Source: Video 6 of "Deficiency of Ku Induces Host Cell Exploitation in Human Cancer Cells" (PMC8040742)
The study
The authors use live-cell imaging and confocal microscopy to examine how human cancer cells behave and interact with their neighbours in culture, in relation to the DNA-binding protein Ku (Ku70/Ku86). They use HCT116 colorectal cancer cells with conditional deletion of Ku70, and DAOY, a line derived from a desmoplastic cerebellar medulloblastoma.

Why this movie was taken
To film DAOY cells for comparison with the Ku70-deleted HCT116 cells. The cells carry a lentiviral Palm-EGFP reporter (green, targeted to cell membranes) and were selected with puromycin for 5 days before imaging; no Ku70 knockdown is described for this movie. Left panel: phase contrast. Right panel: the same field, phase contrast merged with green fluorescence. An orange arrow is drawn on both panels. Stated interval 4 min; the printed clock runs from 00:00:00 to 28:56:00 (read as h:min:s), although the caption speaks of a 48 h period. Scale bar 25 µm.

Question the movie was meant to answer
How do DAOY cells move and interact with neighbouring cells over time, particularly the cell marked by the arrow?

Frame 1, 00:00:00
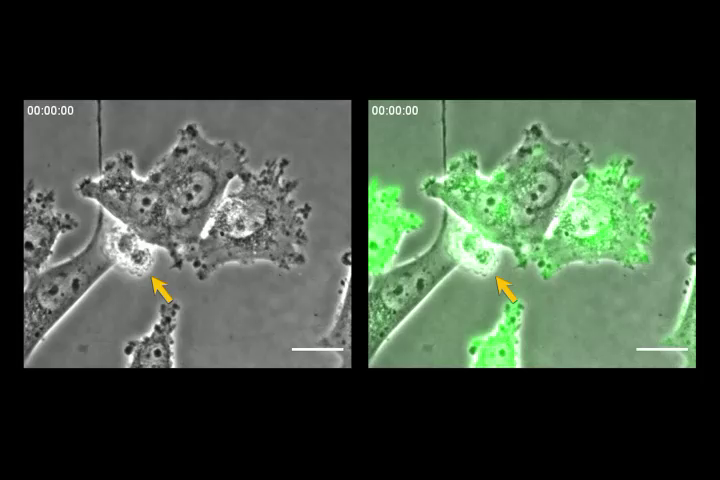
DAOY medulloblastoma cells adhere to the dish and crawl by pushing out actin-driven protrusions, gripping the substrate through integrin adhesions and pulling the rear forward with actomyosin. When they meet, they may retract, adhere, slide over one another or, in some cancer cultures, take in a neighbour. The movie probes these choices without any described Ku70 knockdown, so it shows the line's own behaviour. Palm-EGFP, tethered by palmitate to the plasma membrane and some internal membranes, helps tell touching cells apart because its level varies, probably through differences in lentiviral integration or expression.

At the start, most cells are well spread and interphase-like, with intact nuclei and prominent nucleoli. A central group is packed together, its free edges scalloped and studded with small knobbly protrusions. Two different cells carry little reporter: a smooth, elongated neighbour that reaches toward the group from outside, and the right-hand cell within the group. The arrowed structure sits where the elongated cell meets the group, compact and phase-bright, so it is thicker and less spread than its neighbours. Inside it lie two rounded, granular profiles, each several micrometres across and much larger than the neighbours' nucleoli. It may therefore be two small cells pressed together, a cell with a lobed or condensing body, or one cell inside another. One frame cannot show which.

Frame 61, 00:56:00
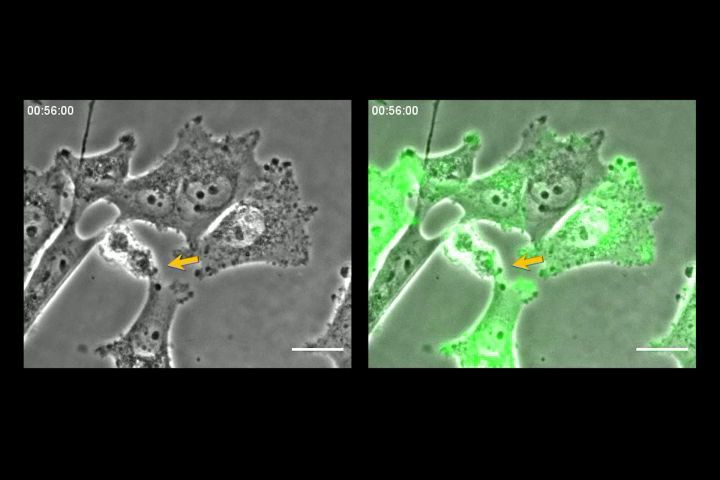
The reporter-rich cell below is crawling toward the arrowed structure and touches it. Its narrow leading protrusion crosses the gap, reaches the structure at about 36 to 44 minutes, then broadens against it, as expected if actin polymerisation drives the front and new adhesions hold it. Contact has not triggered retraction so far. Whether the approach is directed by a cue or is chance migration cannot be told.

The arrowed structure looks like two bodies rather than one. At about 8 to 12 minutes its lower profile becomes a sharply outlined ball roughly 11 µm across, partly surrounded by the bright upper part, so it could be partly enclosed or simply overlapped. By 56 minutes the structure has stretched into two lobes, and open substrate separates much of it from the central group, which makes engulfment by that group unlikely at this stage. It still meets the tip of the elongated, low-reporter neighbour. A second opening, from about 16 minutes, shows the elongated cell and the group parting while staying joined at its edges, consistent with contractile tension on persistent adhesions. Within the group, the dim right-hand cell shows two adjoining nuclei by about 36 to 48 minutes, so it is binucleate. No division is visible.

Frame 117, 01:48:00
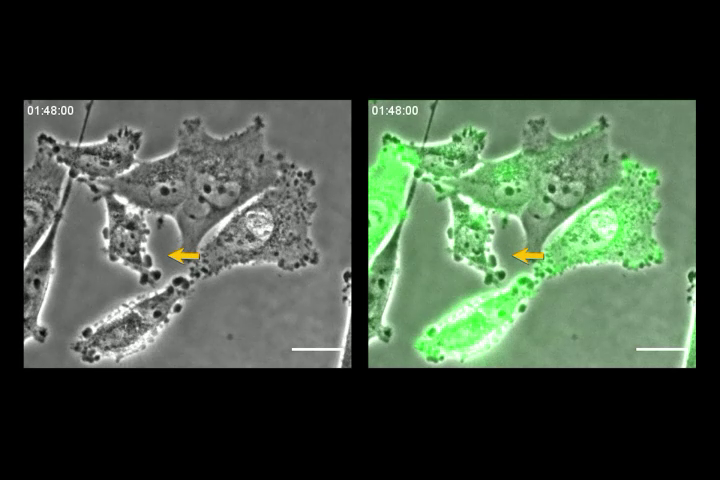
The arrowed structure resolves into two bodies, then becomes one outline. By 01:04 to 01:12 its upper lobe has spread into a flat, dim cell with its own nucleus and nucleoli, while the lower lobe stays compact and granular, joined at a narrow contact. They could be neighbours, recently divided sisters, or a small body leaving the cell that had partly enclosed it. From 01:20 the compact body flattens and rejoins the spread cell; by 01:40 no boundary is clear. Fusion, engulfment, incomplete cytokinesis or simple overlap could all explain this, and without a visible enclosing vacuole none is established.

Adhesions then give way. The arrowed structure and the reporter-rich cell below separate between 01:28 and 01:40, and the thin tether to the elongated, low-reporter neighbour is gone by 01:48. The lower cell thickens into a spindle, probably through actomyosin contraction, while its tip contacts the reporter-rich cell to its right. Both retracting bodies carry rounded edge knobs, possibly blebs or folded protrusions.

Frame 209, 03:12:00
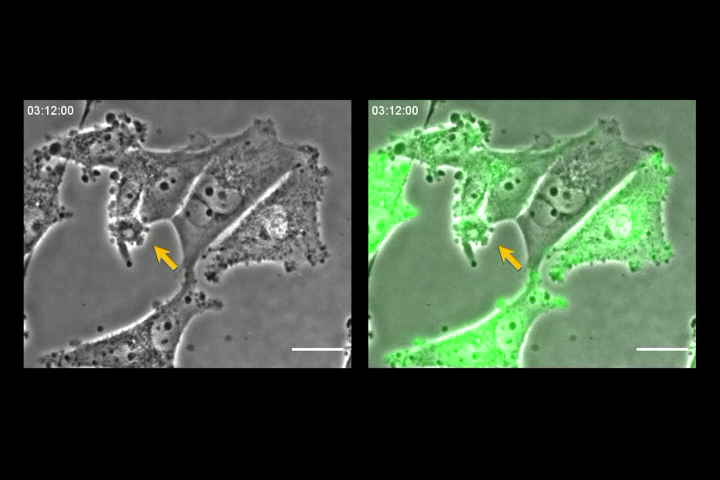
The arrowed structure keeps remodelling without spreading stably, and it stays against the central group. Its free end shortens and roughens from about 02:16, while its side forms a contact with the adjacent central cell that persists to 03:12. By then a flatter upper part lies along that cell, and a small, knobbly body with a thin process sits below. This renewed constriction weakens the earlier idea that the two parts had fused, but they may still be two lobes of one cell. Neither part is seen enclosed by a neighbour. Repeated contraction against weak adhesion probably explains the shape changes, and the thin process could be a retraction fibre or a new protrusion.

The reporter-rich lower cell recovers from its contraction: from 02:16 to 02:44 it flattens and its nucleus becomes clear, so the spindle shape was reversible. Its tip then switches partner, leaving the right-hand cell and joining the low-reporter central cell's tail by 03:12. The central cells stay joined, and their smooth concave free edge suggests cortical tension between adhesions.

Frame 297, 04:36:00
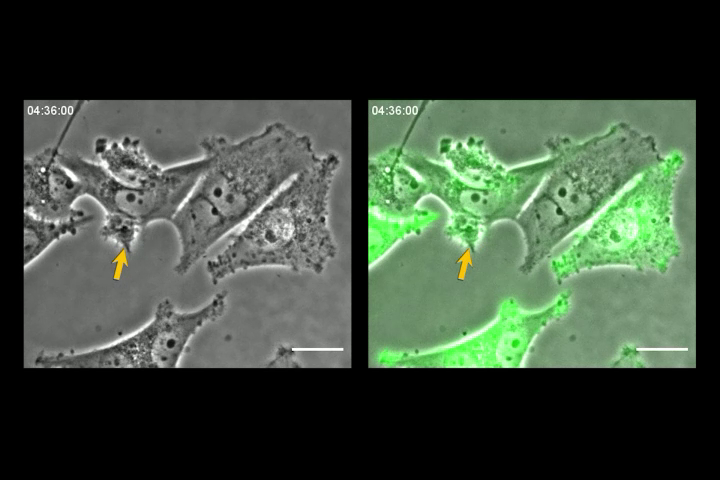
The two parts of the arrowed structure come apart, which shows that they are separate units. Until 03:52 the flatter, nucleated part lies along the adjacent central cell, with an open cleft between them, and meets the small arrowed body at its tip. Within one interval, by 03:56, it lets go and recoils, and it rounds up on the central cell's upper edge, where by 04:20 it is a compact, blebbed cell. So fast a retraction fits stored actomyosin tension released when its lower adhesions failed. The bright crescent along its lower edge could mean it is climbing onto the central cell.

The small body stays behind at the central cell's lower tip. It keeps a knobbly free edge, a short process and dark clumps, with no enclosing vacuole and no clear nucleus, so it could be a small, condensed cell or a cell fragment. It has exchanged one partner for another: its contact is now with the central cell alone. Between 04:08 and 04:36 that cell's nucleus shifts toward the body and ends directly above it, probably moved by actomyosin or microtubule motors as the cell repolarises.

The lower cell's contact with the dim central cell proved brief, lost by 03:28. The reporter-rich cell on the other side extends a pointed protrusion close to the arrowed body.

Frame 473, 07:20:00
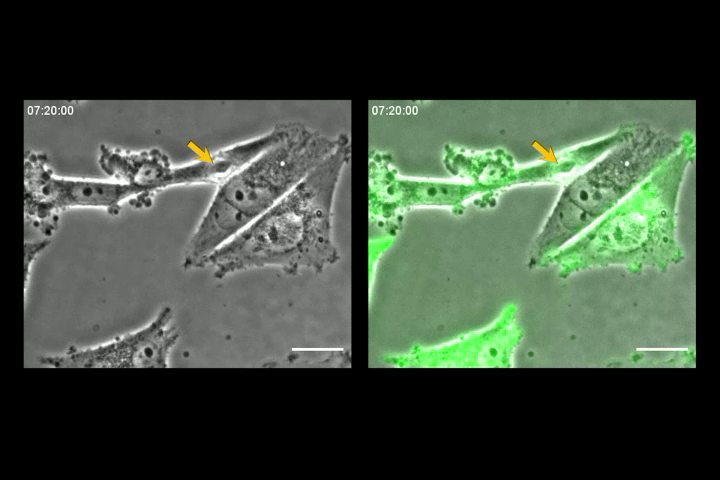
The arrowed body behaves as a separate, motile unit that travels across the central cell rather than staying with the cell it left. By 05:00 it overlaps the central cell's lower edge, beside that cell's nucleus. At 05:32 to 05:56 it condenses into a phase-bright mound around a dark, rounded core carrying Palm-EGFP. By 06:24 it stretches along the central cell's extension, its core now within that cell's outline, and by 07:20 it lies wedged against the low-reporter, binucleate cell of the group. It may have crawled over the central cell or passed through its edge; brief enclosure cannot be excluded, but no closed vacuole is seen.

Meanwhile, the central cell narrows and its concave free edge straightens into a taut bridge, probably because contractile tension pulls between its end adhesions. The blebbed cell above does not respread. From about 06:28 knobs also line the bridge's opposite edge, level with its nucleus, so it probably straddles the bridge. The reporter-rich lower cell withdraws.

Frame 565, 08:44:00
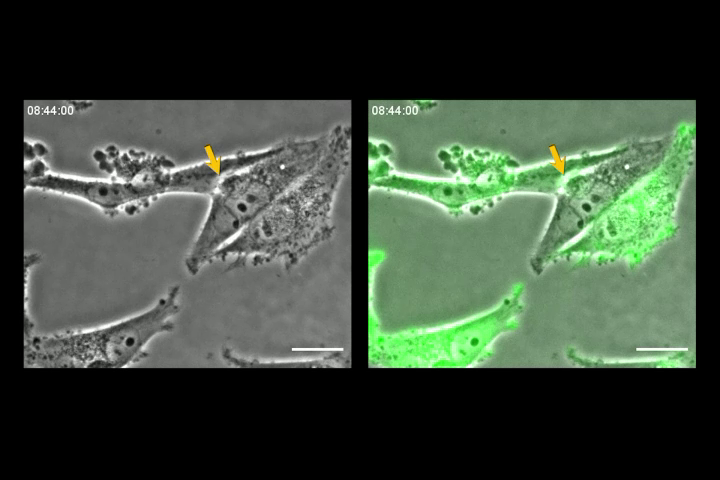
The arrowed body crosses from the central cell into the outline of the low-reporter, binucleate neighbour. From 07:32 to 07:48 the wedge at the junction shortens into a compact, dark, granular body against that neighbour. By 08:04 it lies within the neighbour's outline beside the nuclei, and at 08:28 to 08:32 it is a sharply bounded ball about 12 µm across with dark clumps and a rim of Palm-EGFP, unusual for this dim cell. It can be followed across the junction from one frame to the next, so this is the same body. This is the strongest sign of internalisation so far, and it shifts the candidate host to this neighbour.

In entosis the entering cell uses actomyosin to push in, whereas phagocytic uptake relies on the host's actin cup; this movie cannot separate them. The body is small for a whole cell. By 08:44 its outline is softer, though granular, labelled material remains against the host's edge, so it may be flattening, shifting in depth or backing toward the border. A body lying on top could look the same.

The host keeps both nuclei and its spread shape, and both predate the body's arrival, so neither is the cargo's. Its bright seam with the reporter-rich right-hand cell shortens, probably as the two flatten and their edges adhere or overlap.

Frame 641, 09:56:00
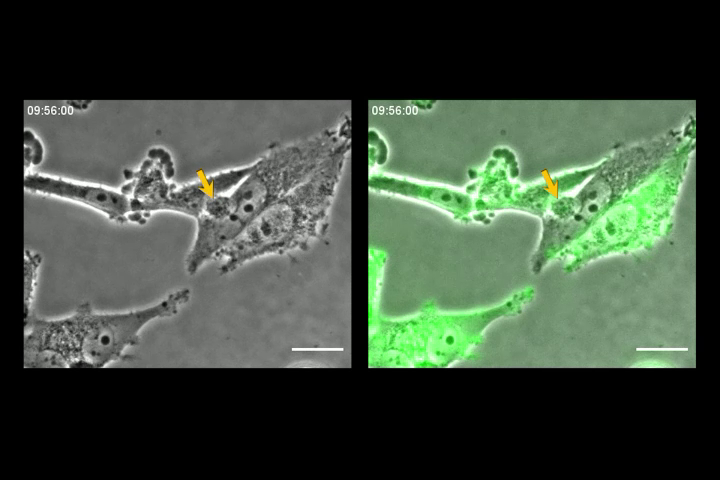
The compact body hovers at the border between the central cell and the low-reporter host, then moves fully under the host's nuclei. It is never lost: at 08:52 to 09:00 it is a dark, granular mass on the host's edge, and from about 09:12 to 09:40 it sits in the junction itself, its outer side capped by the central cell's brighter end. By 09:56 it lies inside the host's outline beside the nuclei, rounded and about 12 µm across. Such back-and-forth movement suggests that it is not yet firmly held, either in an open cup or between overlapping edges. It carries roughly twice the Palm-EGFP signal of the host, so its membrane comes from a brighter cell or a brighter cell's edge overlies it. Granularity could reflect condensation, but no closed vacuole rim is visible. Both host nuclei and their nucleoli stay intact.

Above the junction, a gap widens between host and central cell from about 08:52, suggesting tension is peeling their contact. The blebbed cell condenses, with bright boundaries crossing the bridge and knobs on both sides, strengthening the straddling interpretation. The lower cell narrows its front to a thin process, then its tip broadens again by 09:44, without making contact.

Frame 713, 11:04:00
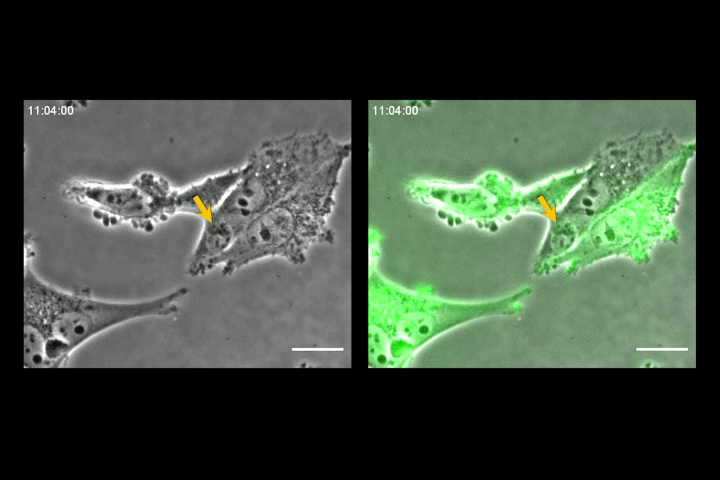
The compact body passes the host's nuclei and settles in its tail. At 10:04 to 10:08 it overlaps the lower of the two nuclei, and by about 10:20 it lies beyond that nucleus toward the host's pointed end, where it persists to 11:04 as a rounded profile with dark clumps and more Palm-EGFP than the host. Both host nuclei remain visible beside it, so the clumps are not a host nucleus and are probably condensed contents of the body. From about 10:16 a continuous gap runs between central cell and host, so the body now travels with the host alone. That favours internalisation, although no rim proves a vacuole and a body lying on top remains possible.

The host stays active: its far edge ruffles and spreads, and phase-bright vesicles appear behind it from 10:28, probably macropinosomes.

Between 11:00 and 11:04, one imaging interval, the central cell's long process recoils, as expected when strained adhesions fail under actomyosin tension, and the cell thickens. Knobs along its lower edge belong at least partly to the blebbed cell, which was already straddling it.

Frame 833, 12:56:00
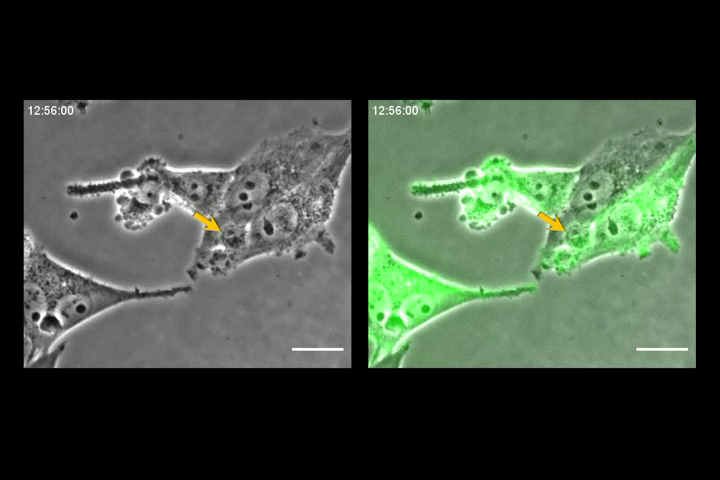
The body stays in the host's tail for more than an hour and a half, then comes to the border. From 11:16 to about 11:56 it has a smooth oval outline with a Palm-EGFP rim, enclosing dark clumps and paler areas, and the host's two nuclei lie clear of it. It loses contrast at about 12:04 to 12:20, is distinct again by 12:40, and keeps its label throughout, so fading reflects flattening or a change of depth rather than loss. Digestion is not shown. By 12:56 phase-bright gaps open beside it, toward the reporter-rich right-hand cell, as if the edge covering it were peeling back. Release from the host has probably begun, although a body wedged between two overlapping cells would also be uncovered this way.

By 11:20 two nuclei separate the central cell from the blebbed cell, which rounds up across the bridge from 12:16. Its blebs change while its nucleus and nucleolus persist, fitting high cortical contractility rather than mitosis or late apoptosis. The central cell closes its gap with the host, leaving a stiff-looking, spiky trailing process. The lower cell's front also narrows to a rod, nearly reaching the host's tail.

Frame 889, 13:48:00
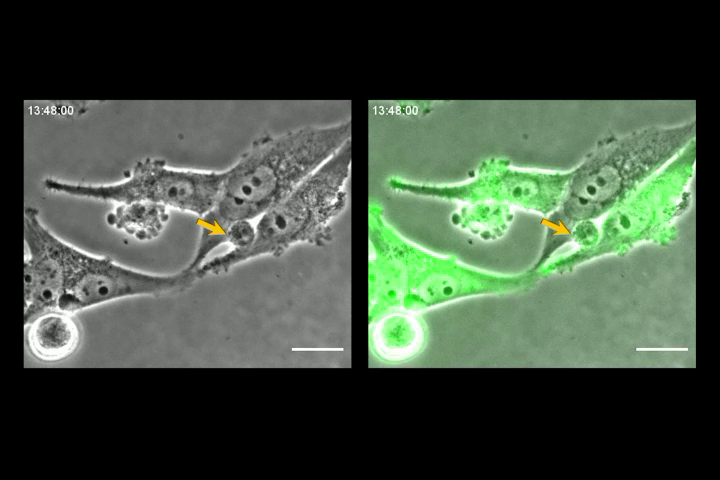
The compact body comes out of the low-reporter host. From 13:04 to 13:20 a cleft opens between host and right-hand cell and runs past the body on both sides, so space that had been covered now reaches it. By 13:48 it is a sharply rounded, granular, Palm-EGFP-positive ball bulging into that cleft, touching both cells. Having been covered by the host's outline for about two and a half hours, it has either been released from an incompletely closed compartment or uncovered as overlapping edges parted. Exit of live inner cells is known from other cultures: in MCF7 entosis, 4 of 13 followed inner cells left their host [PMC5624876]. Its intact, round outline argues that it has not been broken down.

The lower cell's rod reaches the low-reporter tail by 13:40 and broadens, as if a new adhesion now supports spreading. The central cell's process lengthens and tapers, while the blebbed cell's nucleus and bulk probably shift off the bridge; most of its body hangs below by 13:40, still blebbing.

A rounded, Palm-EGFP-positive cell arrives against the lower cell from 13:28. It may be mitotic or loosely attached; no chromosomes are resolved.

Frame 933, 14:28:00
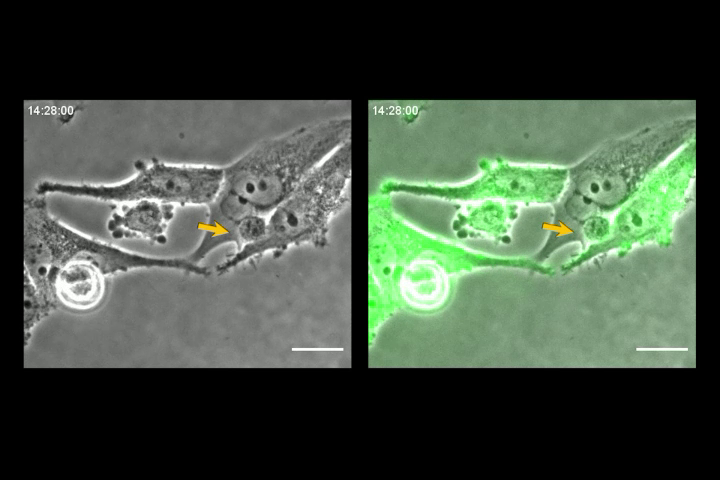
The compact body is being re-enclosed by its neighbours' edges. Open cleft flanks it until about 14:20, but by 14:28 the low-reporter cell has spread a thin margin against it and the remaining space has narrowed. It stays round, granular and Palm-EGFP-positive, with several dark clumps, so it is probably a small cell or condensed fragment wedged between the two cells. Renewed cell-edge contact explains this as well as uptake does; no closed vacuole is seen.

The lower cell's new adhesion gives only partial support. Its broadened front ruffles around 13:56, narrows, then parts from the right-hand cell's tip at 14:20, while its end still meets the low-reporter tail.

The rounded cell moves from the lower cell's margin onto its surface, overlapping a nucleus by 14:28. The line across it probably comes from the underlying edge rather than a cleavage furrow, because its outline stays circular. Overlap here does not mean engulfment. The blebbed cell keeps reshaping its blebs, implying active cortical contractility.

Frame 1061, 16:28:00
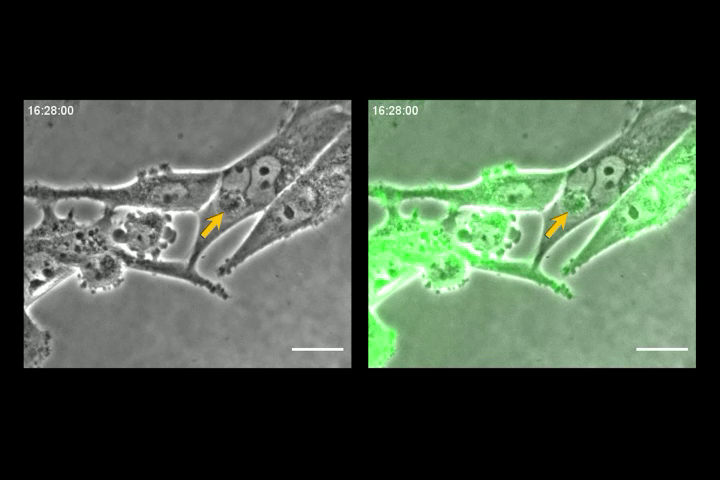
The low-reporter cell takes the compact body back and carries it away from the right-hand cell. Between about 14:36 and 15:00 its thin margin spreads around the body's free side, and by 15:08 the body lies beneath its nuclei with host cytoplasm on every side in view. When the right-hand cell peels away from 15:48, the body stays behind, granular, about 13 to 14 µm across, and still carrying Palm-EGFP that its dim host largely lacks. This second covering, by the host's advancing edge, looks more like active wrapping than the first entry, though the body could also have moved in. The bright crescent beside it at 15:08 could be a vacuole or a cell-edge gap, and its ragged outline by 16:28 could mean shape change or flattening. The host's two nuclei press together above it.

The rounded cell was mitotic. It elongates and pinches at 14:56 and is two rounded daughters by 15:00, and at least one then respreads by 15:48. Meanwhile, the lower cell's upper margin ruffles outward, reaching the still-blebbing cell and the central process by 16:28.

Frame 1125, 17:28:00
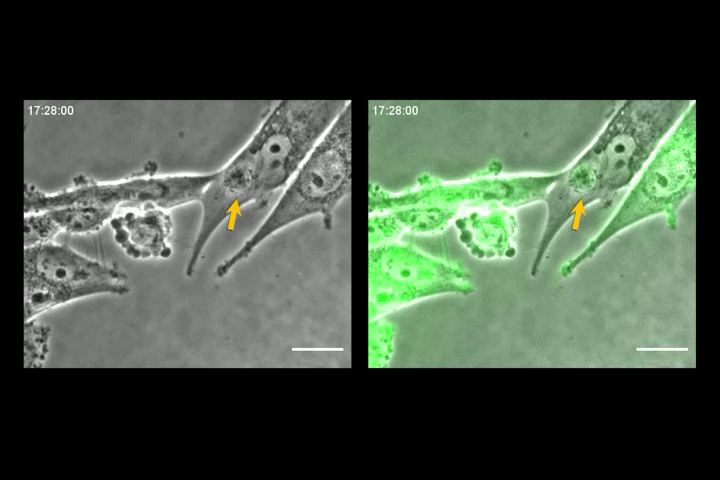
The compact body now looks held within the low-reporter cell, the strongest case for internalisation so far. From 16:40 it stays round, granular and Palm-EGFP-positive while shifting from below the host's nuclei to beside them, and by 17:28 host cytoplasm separates it from the free edges. Its persistent outline argues against the breakdown or flattening I suggested at 16:28. Cytoskeletal transport of a vacuole could explain the shift, but no rim is resolved and a cell lying on top is still possible. The adjoining nuclear profile becomes hard to separate, perhaps overlapped or deformed by the body; nuclear fusion is not shown.

Around it, adhesions fail: the host's tail frees itself from the lower cell's rod by about 16:56 to 17:08. The rod shortens, then vanishes by 17:28 as a gap opens, crossed by thin strands, probably retraction fibres left at old adhesions. The rounded presumed daughter loses its circular outline from 16:44 and spreads, fitting post-mitotic readhesion. The blebbed cell remains rounded and attached to the bridge.

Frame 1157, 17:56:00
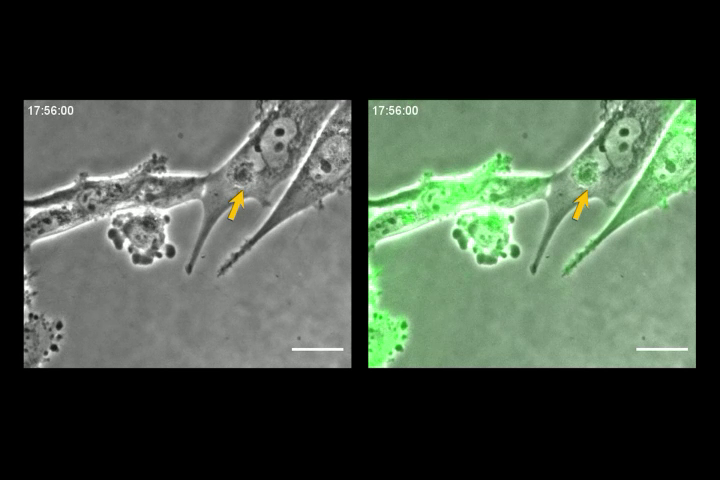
The reporter-rich lower cell loses its grip and retracts. Most of its front collapses between 17:28 and 17:32, leaving a thin stub that is gone by 17:48 as the body leaves the field. The fine strands above it vanish in the same first step, fitting failure of its last adhesions under actomyosin tension.

The compact body keeps its place in the low-reporter cell, still round, granular and Palm-EGFP-positive, which supports retention but shows no digestion. The pale, curved zone between it and the larger nucleus carries a dark nucleolus, so it is the host's second nucleus pressed aside by the body rather than vacuole space.

On the bridge, a bright cell slides up from the lower margin. By 17:48 its nucleus, with several nucleoli, lies within the bridge, and the lower edge has straightened, suggesting it spreads over or along the central cell under tension. The blebbed cell remodels its blebs within minutes, so its cortex is still contractile. The right-hand cell's trailing process thins and roughens, probably withdrawing.

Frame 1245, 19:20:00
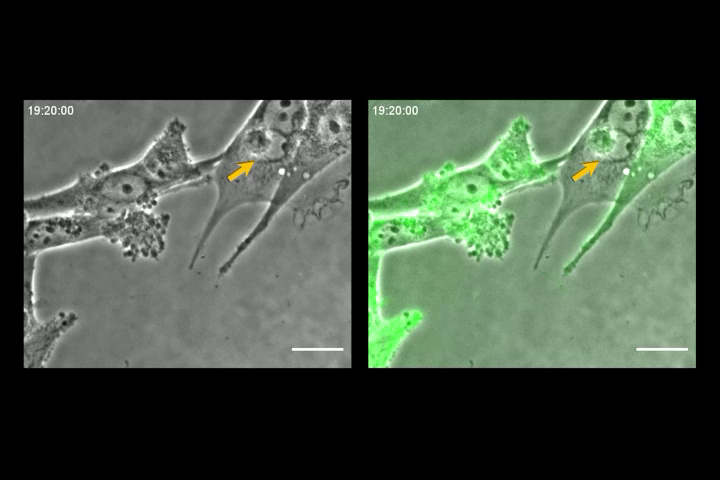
The low-reporter host keeps the compact body as it advances, which strengthens the case for internalisation. Body and both nuclei shift together away from the host's thinning tail, and the body stays granular and Palm-EGFP-positive. Between about 18:16 and 19:20 the second nucleus, with its dark nucleolus, is bent into a crescent around the body. Crescent-shaped host nuclei are typical of entotic cell-in-cell structures [PMC7563411], and the indentation means that the body presses firmly on the nucleus. The bright crescent between them may be vacuole space, but no complete rim is visible.

The host and right-hand cell close their gap by about 19:04, while the latter sends out a thin, ruffling lamella on its far side.

On the bridge, the bright cell contracts into a knobbly mound by 18:24, then crawls toward the host as a pointed cell, uncovering the central cell's nucleus behind it. The blebbed cell flattens into a fan with smaller blebs from 18:52, suggesting cortical tension eases as adhesion improves. The lower cell's retraction was partial: its blebbed margin re-extends as a pointed protrusion.

